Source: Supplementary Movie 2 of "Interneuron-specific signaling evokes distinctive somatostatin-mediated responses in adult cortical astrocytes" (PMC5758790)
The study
The authors use light to activate one of two classes of inhibitory interneuron, parvalbumin (PV) or somatostatin (SST), in mouse somatosensory cortex and image calcium in nearby astrocytes.

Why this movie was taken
It is the SST example. An astrocyte in layer 2/3 of a living, urethane-anaesthetised adult mouse expresses the calcium sensor GCaMP6f (brighter when calcium rises); SST interneurons express the light-gated channel ChR2. Two-photon imaging. Three recordings, stacked and played together: top, Bsl (basal, no stimulation); middle, Stim 10 (after 10 blue light pulses, 150 ms each at 1 Hz); bottom, Stim 30 (after 30 pulses). They were recorded one after another, not simultaneously. False colour, apparently black/blue for dim to green/yellow for bright; no colour key is given. Each lasts 160 s, acquired at 1 Hz (1 s per frame), played at 15 frames per second. A 10 µm scale bar is mentioned but not evident in the frames checked. No clock is printed.

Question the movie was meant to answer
Does calcium activity in the astrocyte differ between the three conditions, and if so where and how?

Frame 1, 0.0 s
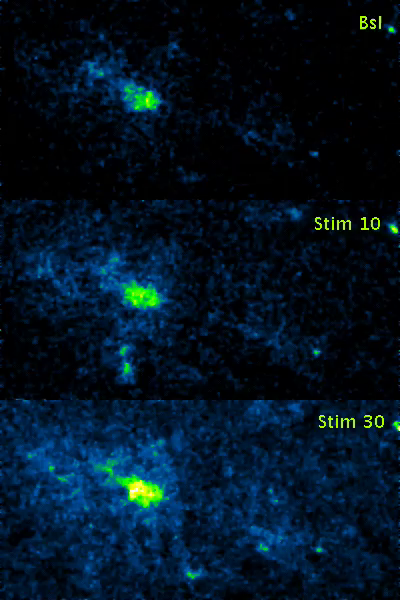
The cell here is a protoplasmic astrocyte: a small soma, a few main branches, and a cloud of fine processes, mostly too thin to resolve, that contact synapses. Astrocytes signal largely through calcium, released from internal stores via IP3 receptors or entering across the membrane, often confined to microdomains within processes. SST interneurons release GABA and can release the peptide somatostatin. In other work, GABA acting on astrocytic GABA-B receptors raises their calcium, so driving these neurons through ChR2 tests whether the astrocyte registers their activity, and whether more pulses recruit more of it.

At the start, the soma is the brightest structure in all three recordings. That probably reflects its thickness and sensor content as much as its calcium, since it is bright even at Bsl, where the processes are faint. In Stim 10, two small spots in line, separated from the soma, are bright and nearly absent at Bsl, suggesting local calcium elevation in a process. In Stim 30, the soma and an adjoining branch are brighter, with several scattered bright points. The diffuse signal is also higher there, which could mean raised calcium in unresolved processes or simply a shifted baseline between successive recordings. One frame cannot separate resting brightness from a transient, or establish that light caused these differences.

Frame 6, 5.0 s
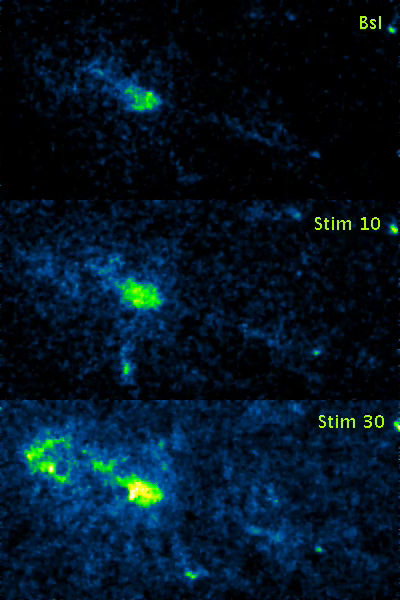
In Stim 30 the astrocyte generates a local calcium event in its distal processes, beyond the branch next to the soma. The scattered bright points seen there at the start were probably its first foci: they brighten over the first seconds, and by 5 s they have joined into a looped network. IP3-driven store release, with calcium recruiting neighbouring receptors, could fill in between foci this way, although entry across the membrane could contribute. The pace cannot decide, because the displayed frames are smoothed over several seconds (even the noise persists that long), so release may have been faster than this climb. The dark gaps inside the loops are probably structures the processes wrap around, or parts of the cell out of focus.

The soma stays bright but nearly steady, so this event is confined to the processes so far. In Stim 10, the spot nearer the soma fades within a few seconds while its neighbour persists, which suggests the first was the tail of a microdomain transient. Bsl shows no comparable event. One event cannot yet be attributed to the SST interneurons, since astrocyte processes also fire spontaneously.

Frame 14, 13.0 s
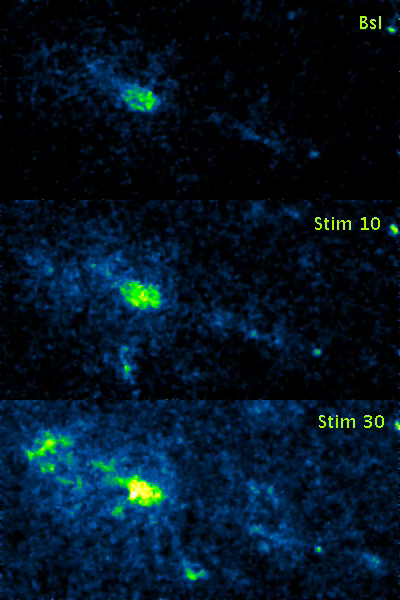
In Stim 30 the distal event peaks and begins to shut down while other parts of the same astrocyte switch on. The looped network is fullest at about 6 to 9 s, then breaks into fragments by 13 s, its side nearer the soma fading first and its hottest focus dimming late. SERCA pumps refilling the stores and extrusion would clear calcium like this once IP3 receptors close, but the smoothed display stretches the decline, so the underlying event may have been shorter.

Meanwhile a short process beside the soma lights up from about 8 s, a separate distal spot enlarges, and a faint patch appears far on the opposite side by 12 to 13 s. This staggered timing, with no visible front linking the sites and only a slight rise in the soma, suggests semi-independent microdomains rather than one cell-wide wave.

Stim 10 shows only its persisting spot, slightly dimmer, and weak brightening in a process across the soma. Bsl stays quiet.

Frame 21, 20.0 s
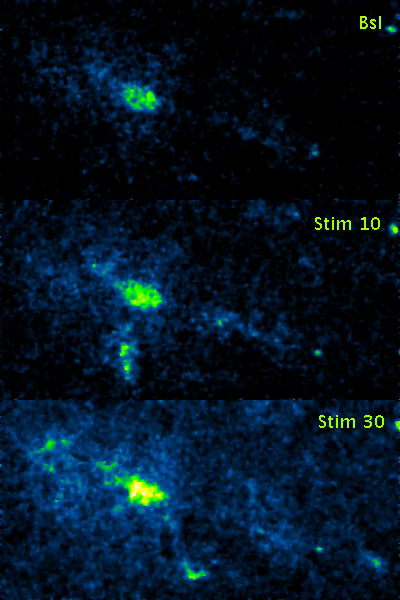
In Stim 10 a local microdomain is reactivating. The process separated from the soma regains its second focus, on the side nearer the soma, from about 15 to 16 s, and by 18 to 20 s this matches or exceeds the neighbour that stayed lit. It is apparently the spot that faded in the first seconds, so the same site probably fires repeatedly. A gap of 10 s or more would let stores refill and IP3 receptors recover from inactivation, though fluctuating membrane entry is also possible. The soma hardly changes. In the process across the soma, a weak focus fades as another appears closer to the soma.

In Stim 30 the distal network keeps decaying to thin remnants, and the short process beside the soma fades too. The separate distal spot stays active and the far patch brightens modestly, to about 16 to 18 s, so recovery is as local as onset. Bsl remains quiet.

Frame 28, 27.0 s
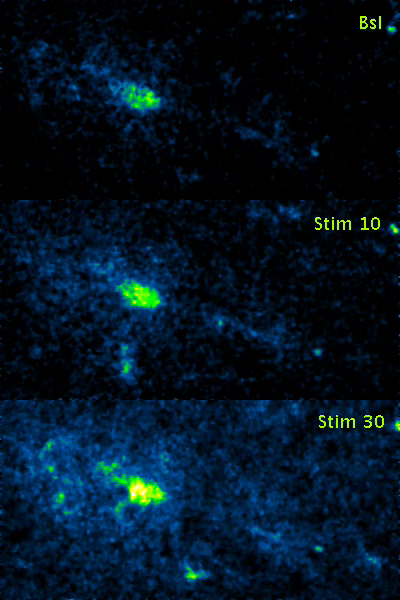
In Stim 10 the reactivated microdomain switches off again, while in Stim 30 calcium activity moves to other sites. In Stim 10 the focus nearer the soma weakens from about 22 to 24 s and is dim by 27 s, so its second event looked roughly 10 s long, part of which is temporal smoothing. Its neighbour shrinks but stays lit, as it did after the first event. Two adjacent sites in one process that recover so differently probably have separate release or clearance machinery, although a persistently bright spot could also be a thicker, sensor-rich part of the process.

In Stim 30 the outer side of the distal network loses its remaining bright strand by about 24 s, while a focus on another side of the same network strengthens by 25 to 27 s. A short curved process beside the soma, the one that fired from about 8 s, also brightens again. The far patch fades and the separate distal spot contracts. The soma barely changes, so these look like local restarts rather than a spreading wave. Bsl shows only a faint distal patch brightening, the first weak activity there.

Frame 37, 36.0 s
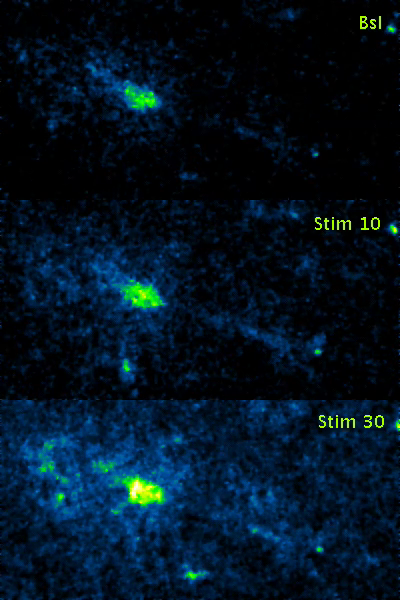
In Stim 30 the astrocyte neither fires a large event nor falls silent; weak local activity keeps turning over. The curved process beside the soma holds its second event until about 33 s, then fades by 36 s, and the neighbouring branch dims where it joins the soma. Over the same seconds, foci on the outer side of the distal network strengthen again, though well below the first event. That could reflect incomplete store refilling, partly inactivated IP3 receptors or a weaker drive. Across the soma, the far patch is gone by about 32 s as a small focus emerges in a process nearer the soma. The soma stays steady, so no somatic surge accompanies these restarts.

In Stim 10 the focus nearer the soma is gone by about 30 s, as is the one across the soma. Its neighbour persists as a compact spot, which strengthens the idea of a thicker, sensor-rich segment, though sustained calcium remains possible. At Bsl the faint distal patch fades and others appear further along the same territory, so weak turnover goes on without stimulation.

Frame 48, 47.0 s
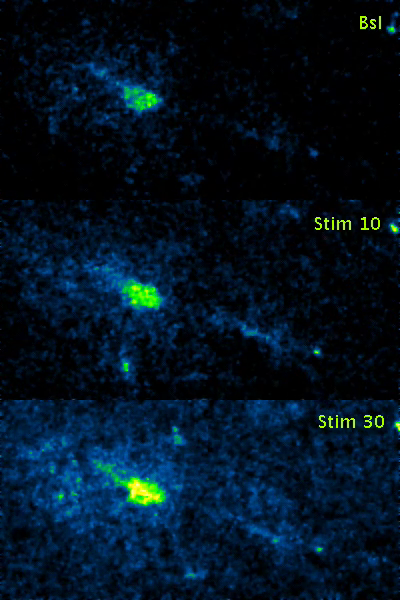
The astrocyte is still switching its microdomains on and off site by site. In Stim 30 the distal network's outer foci and the separate distal spot fade, mostly by 42 s. Across the soma, two paired foci rise from about 38 s, peak near 40 to 42 s and fade by 47 s. Another small process, lateral to the soma, brightens from 38 s, gains a second focus by 42 s and stays lit. The branch beside the soma also refills into a nearly continuous strand by 45 s, yet the soma does not brighten. Its larger volume and buffering probably dilute what arrives, or release stops at the branch base.

In Stim 10 a short stretch of the process across the soma has its clearest event so far, rising from 40 s, peaking at 43 to 45 s and weakening by 47 s. The persistent spot holds. At Bsl only faint distal patches are active, so the contrast lies in the processes, though recording order and the dimmer Bsl baseline could contribute.

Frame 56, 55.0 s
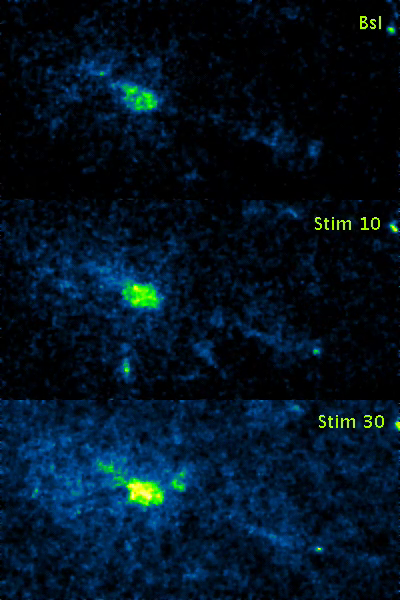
In Stim 30 the astrocyte activates a process close to the soma as its other active sites shut down. A hooked process starts as a faint focus at 50 to 51 s and becomes bright by 54 to 55 s. It lies on the opposite side of the soma from the curved process that fired from about 8 and 25 s, so this is a second near-soma microdomain rather than a third event at the first. Separate sites around one soma fit patchy release machinery or local synaptic input. The paired foci in the small process lateral to the soma fade by 50 to 51 s, but no visible front links the two. The distal network's remaining foci also dim, and the soma stays steady.

In Stim 10 the process across the soma returns to a faint strand, while a new patch forms nearby from about 50 s.

Bsl is no longer quiet. From about 52 s a fine process beside the soma brightens, distal patches rise on both sides of the cell, and a small focus appears in the branch. This activity arises without stimulation, so it is probably spontaneous, and the contrast with Stim 30 is one of degree.

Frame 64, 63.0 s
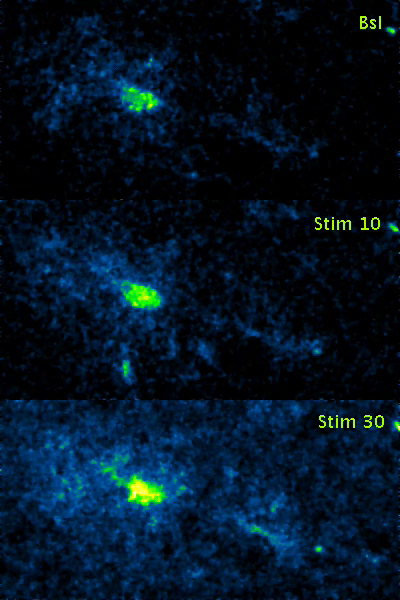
In Stim 30 the astrocyte shuts down the hooked process beside the soma and activates the long process across the soma. The hook stays strong to about 59 s, then breaks into faint points by 62 to 63 s, as local release ends and calcium is cleared. The long process brightens from about 60 s, becomes a distinct short strand by 62 to 63 s, and gains a separate focus nearby. No signal visibly travels between hook and strand, and the soma stays steady, so local initiation is more likely than a wave, though a fast or out-of-plane link could be missed. Weak foci also return in the distal network and around the branch that joins the soma.

In Stim 10 the persistent spot holds and little else changes. Bsl has its busiest stretch so far: several separated sites, including distal patches on both sides and a fine process below the soma, peak within a few seconds of each other at about 57 to 61 s, and the process beside the soma is still climbing at 63 s. Shared input or chance could align them, and it shows that spontaneous activity can engage many microdomains at once.

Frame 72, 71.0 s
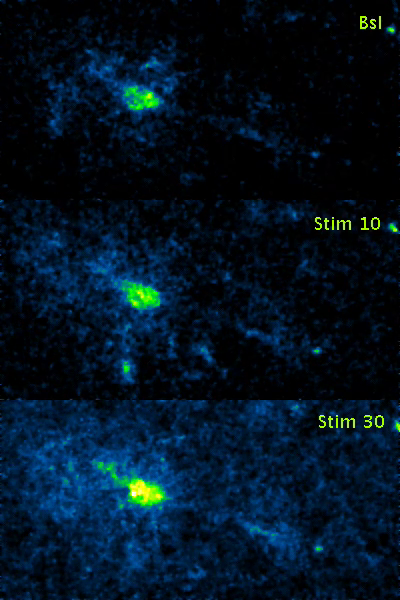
In Stim 30 the astrocyte ends the event in the long process across the soma, while calcium in the branch joining the soma stays high or rises slightly. The strand in the long process holds from 64 to about 67 s, then fades to a faint remnant by 70 to 71 s, and the focus near it is gone by about 68 s. Its time course is hardly wider than the display's own smoothing, so the underlying release was probably brief and its true duration cannot be read. The hook's last points and most distal-network foci also fade. The branch becomes a more continuous strand by 68 to 71 s, and the soma's hottest area brightens slightly, too little to call a somatic surge.

In Stim 10 a weak focus rises in a fine process below the soma at 66 to 68 s and fades by 70 s, while the patch that formed from about 50 s persists. At Bsl the process beside the soma stays lit, with a second short stretch of it peaking near 70 to 73 s, and the distal patch brightens again. These events outlast the smoothing, so sustained activity also occurs without stimulation.

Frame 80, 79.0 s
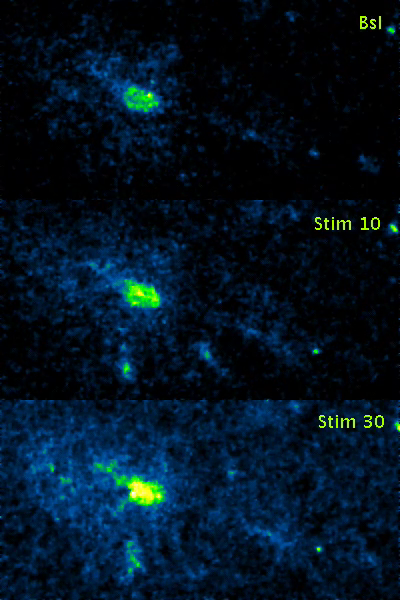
In Stim 30 the astrocyte starts a new event in a process separated from the soma, while its main branch stays active. A ragged strand appears there by 74 s and remains bright through 79 s. It lies about where the two-spot process sits in Stim 10, so one excitable region probably responds in both recordings; the broader strand suggests a longer stretch is recruited here. The curved process beside the soma, on the side away from the hook, brightens weakly from about 74 to 75 s, and two distal-network foci return by 76 s. These sites start within a few seconds of each other, so a shared input is possible, but no front is seen crossing between them. The soma's hottest area enlarges slightly, still well short of a somatic surge.

In Stim 10 the patch present since about 50 s sharpens into a focus by 78 to 79 s, and weak points appear in the branch joining the soma. At Bsl the process beside the soma fades slowly and a distal patch shuts down as another, far from the soma, appears faintly by 78 s, consistent with spontaneous turnover.

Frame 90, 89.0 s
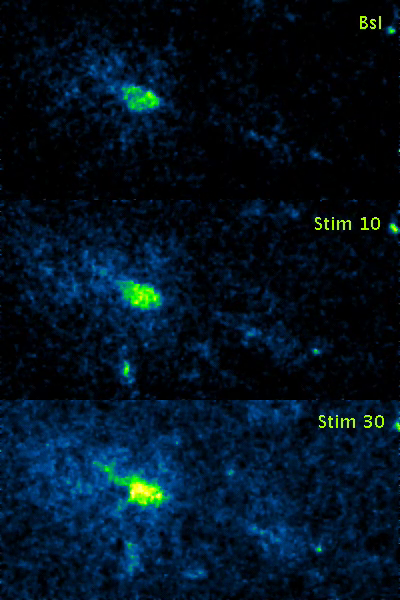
In Stim 30 the astrocyte's distal microdomains quieten while the process separated from the soma only partly clears. Its strand dims from about 79 s and looks diffuse by 84 s, yet it keeps more than half of its rise through 84 to 88 s, so release there probably continues at a lower level rather than ending. The distal-network foci dim by 84 to 86 s, and the long process across the soma shows a faint thin strand at 81 to 84 s that then weakens. The curved process beside the soma has another small event near 86 s. The main branch remains a continuous strand, its outer end dimming slightly by 89 s, but it is about as bright as at the start of the recording, so much of this is probably resting signal in a thicker process; the soma still does not surge.

In Stim 10 the focus in the neighbouring patch fades by about 86 s, while the persistent spot holds. At Bsl the far distal patch peaks near 81 to 82 s and is nearly gone by 86 s, another weak, probably spontaneous event.

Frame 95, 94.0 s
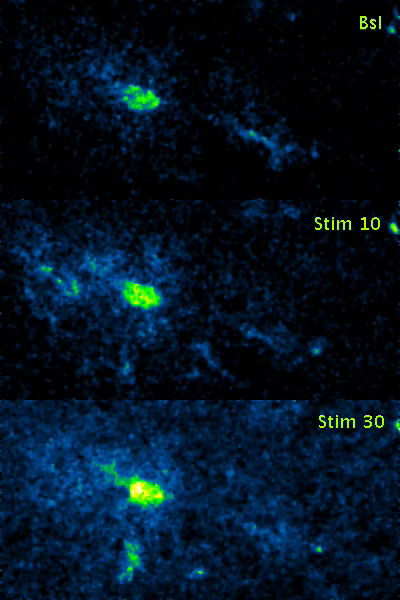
The astrocyte now starts local events in all three recordings. In Stim 10, distal processes beyond the soma-joining branch light up as a curved chain of foci from about 91 s, reaching a clear arc by 94 s. This is apparently the territory of the distal network in Stim 30, so it is probably excitable in both recordings. Meanwhile the long-lasting spot dims from about 92 s and is faint by 94 s. A loss this large while nearby structures stay in place argues against a thick, sensor-rich segment and favours calcium held high there for some 90 s.

In Stim 30 the process separated from the soma brightens again from about 88 to 90 s. It had never returned to its level before 70 s, so this is renewed release on top of sustained calcium rather than a restart after recovery. The separate distal spot also brightens a little, while the main branch dims slightly.

At Bsl the long process across the soma brightens from about 91 s into a branched strand, the most extended unstimulated event so far. Somata stay steady throughout, so spontaneous activity can also recruit extended processes.

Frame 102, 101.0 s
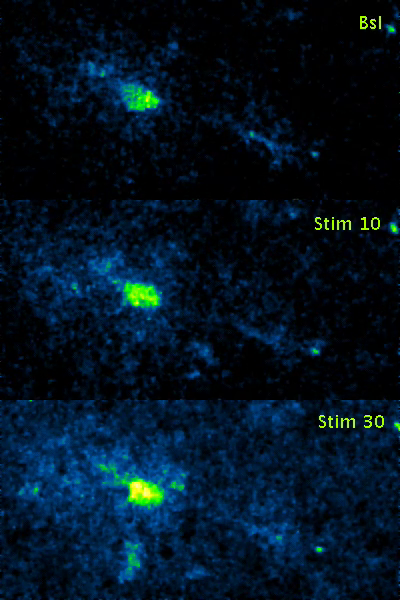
In Stim 10 the astrocyte ends its distal event. The arc of foci holds to about 96 s, then breaks up by 98 to 99 s, leaving one weak point on the side nearer the soma. As it fades, the soma-joining branch gains a modest focus and a point at its base. Calcium could be spreading inward, but no moving front is visible, so separate release is as likely. The long-lasting spot is gone by 99 s.

In Stim 30 the hooked process beside the soma reactivates from about 98 s, nearly 50 s after its previous start. The curved process on the other side of the soma fired at different times, so the two do not share one rhythm, and a gap this long says little about store refilling or receptor recovery. The process separated from the soma weakens slowly, the main branch thins, and small distal foci appear.

At Bsl the spontaneous strand peaks near 95 to 98 s and is declining by 101 s, as a weak focus appears in the branch near the soma. Its time course resembles that of events in the stimulated recordings, but temporal smoothing would give any brief event this shape. Somata remain steady.

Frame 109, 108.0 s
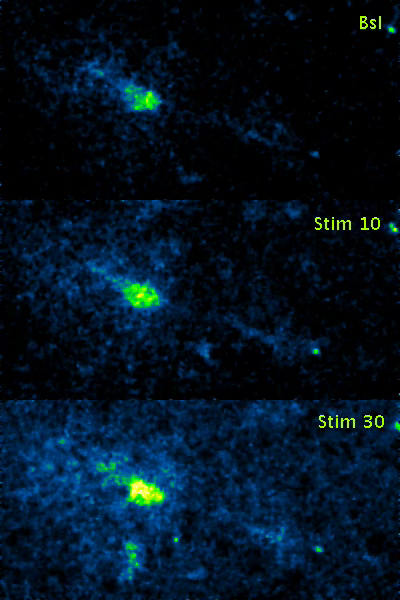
The astrocyte is clearing calcium from several microdomains, and only small new events begin. In Stim 30 the hooked process beside the soma stays lit to about 104 s and fades by 107 to 108 s, again a local event without a somatic response. The distal foci furthest from the soma fade too. The process separated from the soma instead narrows into a brighter strand by 106 s, so release there is probably renewed before clearance finishes. An isolated point appears near it from 106 s.

In Stim 10 the branch focus and distal point fade by about 103 to 104 s, leaving a thin strand reaching the soma. The soma stays essentially steady, so this adds no good evidence for inward spread. A weak patch brightens well away from the soma from about 102 s.

At Bsl the spontaneous strand is a faint trace by 104 s. From about 106 s this recording shows its own opening seconds again, down to the noise, so nothing there is new and the unstimulated sample is only about 106 s long. Durations look alike across conditions, but the smoothing sets much of that, so they say little about shared kinetics.

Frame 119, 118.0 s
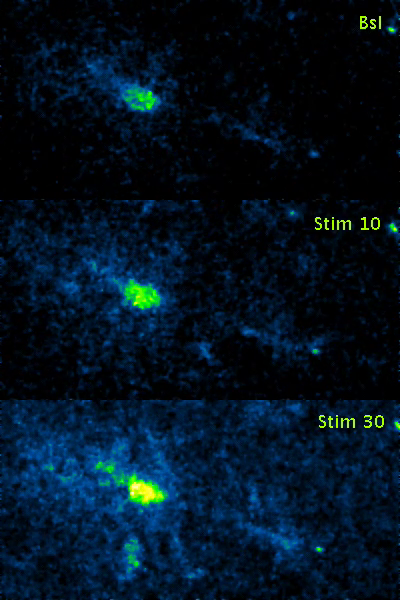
The astrocyte is in a quieter phase, ending small events while release continues at its most persistent Stim 30 sites. There, the process separated from the soma stays lit to about 116 s and only loosens into dimmer fragments by 118 s. It has been raised since about 70 s with one partial dip, which fits renewed release outlasting clearance. The isolated point near it fades by 113 to 115 s and lasted no longer than a single brief release would look after smoothing. In the distal network, the focus active at 108 s fades while others further out appear by 110 to 111 s and weaken by 118 s, again a local turnover. The soma-joining branch stays active without a somatic surge, and the long process across the soma shows a weak, diffuse rise.

In Stim 10 the branch strand thins, and a small focus returns in the distal territory near 118 s. Bsl is still replaying its opening, so it adds no new evidence. The astrocyte looks most active in Stim 30, though recording order or baseline could contribute.

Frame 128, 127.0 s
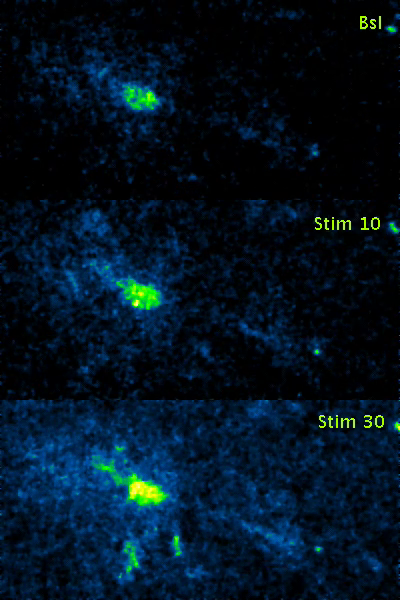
In Stim 30 the astrocyte recruits a second microdomain beside its most persistent one and renews release there. A short process below the soma starts as a point at 120 s and lengthens into a bright strand by 124 s, still lit at 127 s. It starts exactly where the isolated point flashed at about 106 to 113 s, so a site that gave one small event now drives a longer one. A fine process in the matching place lit up briefly in Stim 10 at 66 to 68 s, so it is probably a fixed excitable spot. Its neighbour, the process separated from the soma, is loose and dim to about 121 s, then tightens into a forked strand by 124 to 127 s. Shared input could drive both, but no signal visibly crosses between them. The soma-joining branch becomes more continuous as the distal foci beyond it fade, and the soma stays near its previous level.

In Stim 10 a thin process beyond the branch brightens from 124 s, a separate distal patch further out rises from about 120 s, and the soma's hot points intensify slightly, short of a somatic surge. Bsl is a replay and shows nothing new.

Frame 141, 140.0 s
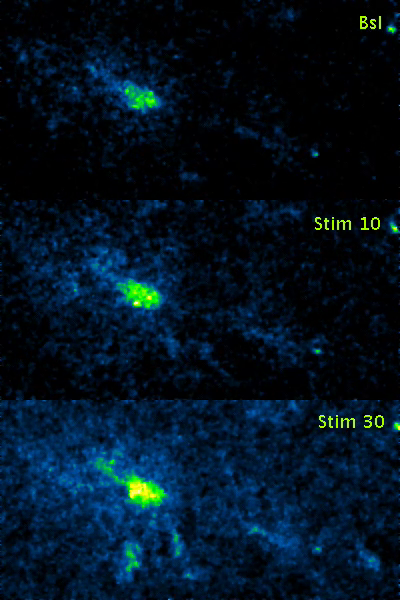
In Stim 30 the astrocyte sustains calcium in its two neighbouring processes below the soma, then begins to clear it from one. The short strand that began at 120 s holds to about 136 s and is dimmer and broken by 140 s, outlasting both the smoothing and most earlier events, so release was probably renewed before uptake and extrusion caught up. The forked strand loosens only slightly. Faint points appear between the short strand and the soma from about 134 s, which could be calcium reaching inward or separate weak release; no front is visible and the soma does not surge. Across the soma, the long process gains a small focus at its nearer end by 136 to 138 s and a far patch brightens modestly, while the soma-joining branch thins.

In Stim 10 the thin process beyond the branch and the outer distal patch peak near 129 to 134 s and fade by 140 s. The fine process below the soma that lit at 66 to 68 s fires again, from about 136 s to a peak near 140 s. It matches the place of the short strand in Stim 30, which supports a reusable microdomain. Bsl is still a replay.

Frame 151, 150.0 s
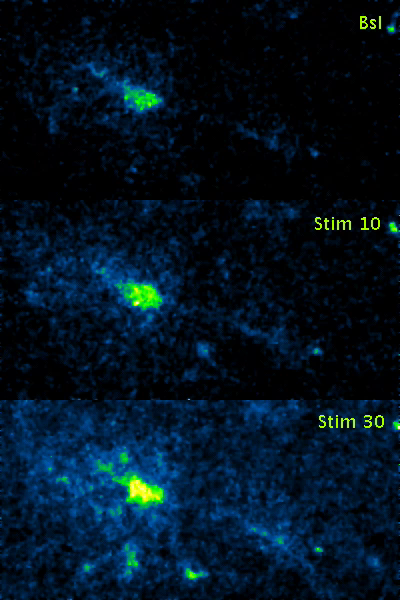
In Stim 30 the astrocyte shuts down the short strand below the soma and restarts its separate distal spot. The strand is nearly gone by 143 to 145 s, while a focus beyond it brightens from 142 s, is strong by 145 s and stays lit at 150 s. This is the same site that was bright for the first 40 s of the recording and had been dim since, apart from a small rise near 93 s, so a microdomain can fall silent for about 100 s and fire strongly again. Calcium or a shared input could have passed outward from the strand, but no front crosses the gap, so separate release is as likely. A faint patch at the same place at Bsl marks it as an existing process.

The forked strand narrows but persists, and a small focus appears lateral to it by 150 s. The far patch across the soma peaks again near 145 s. The curved process beside the soma rises at 143 to 145 s and then weakens, and the soma-joining branch breaks into separate foci, none raising the soma much.

In Stim 10 the patch first seen from about 50 s strengthens again from 145 s. Bsl is still a replay.

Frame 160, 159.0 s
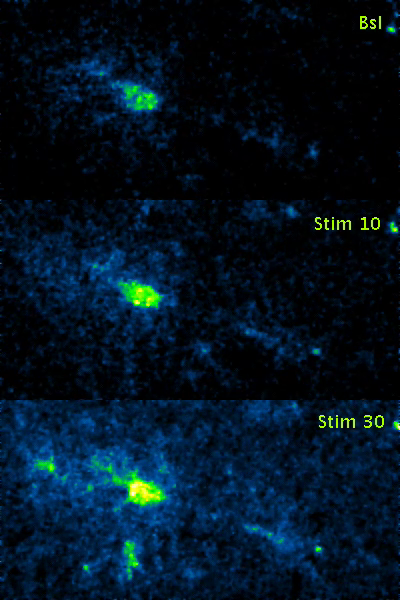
In Stim 30 the astrocyte ends the recording still moving calcium activity between sites. The separate distal spot that had restarted beyond the short strand fades from about 153 s and is nearly gone by 156 to 158 s, so its second episode was far shorter than its first. A new event starts in the outer distal network, at the place that was hottest at 5 to 9 s, brightening from 154 s into a compact patch by 156 to 159 s. It lies on the far side of the soma from the fading spot, so direct spread between them is unlikely. The forked strand stays lit, and the long process sharpens modestly, without a somatic surge.

In Stim 10 the patch below the soma weakens by 158 to 159 s. Bsl only repeats its early frames.

Across the movie, Stim 30 has the largest area of active process, Stim 10 less and Bsl least, although the number of separate events differs less clearly. This is consistent with SST activity, through GABA or somatostatin, recruiting more of the cell, but one cell, a higher baseline, a shorter Bsl sample and recording order leave causation unproven.

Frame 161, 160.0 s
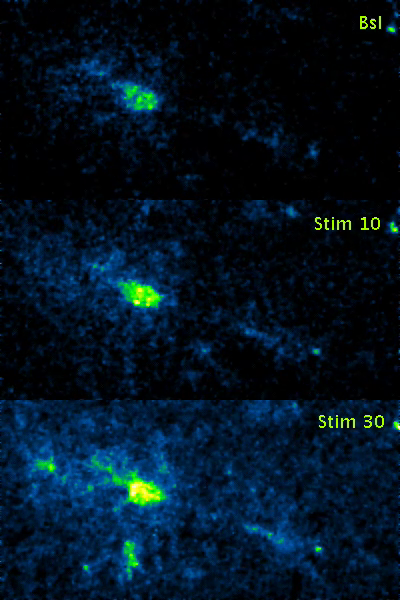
The astrocyte does not visibly change in this last second. In Stim 30 the outer distal patch, the forked strand, the soma-joining branch and the long process across the soma all stay lit, and no new site starts in any recording. With the display smoothed over several seconds, one frame could hardly differ from the last, so this stillness says little about how fast calcium is released or cleared.

The Stim 30 recording therefore ends with events still under way, so the distal patch's duration of about 6 s is only a minimum. It also ends without settling to the level seen in the single 106 s of Bsl. If SST interneurons started this activity, their effect probably outlasts the light pulses by minutes, as slow GABA-B or somatostatin receptor signalling might allow; in slices of visual cortex, microdomain activity stayed raised during recovery after 30 SST pulses (PMC9102536). A raised baseline or spontaneous drift between recordings could look the same.

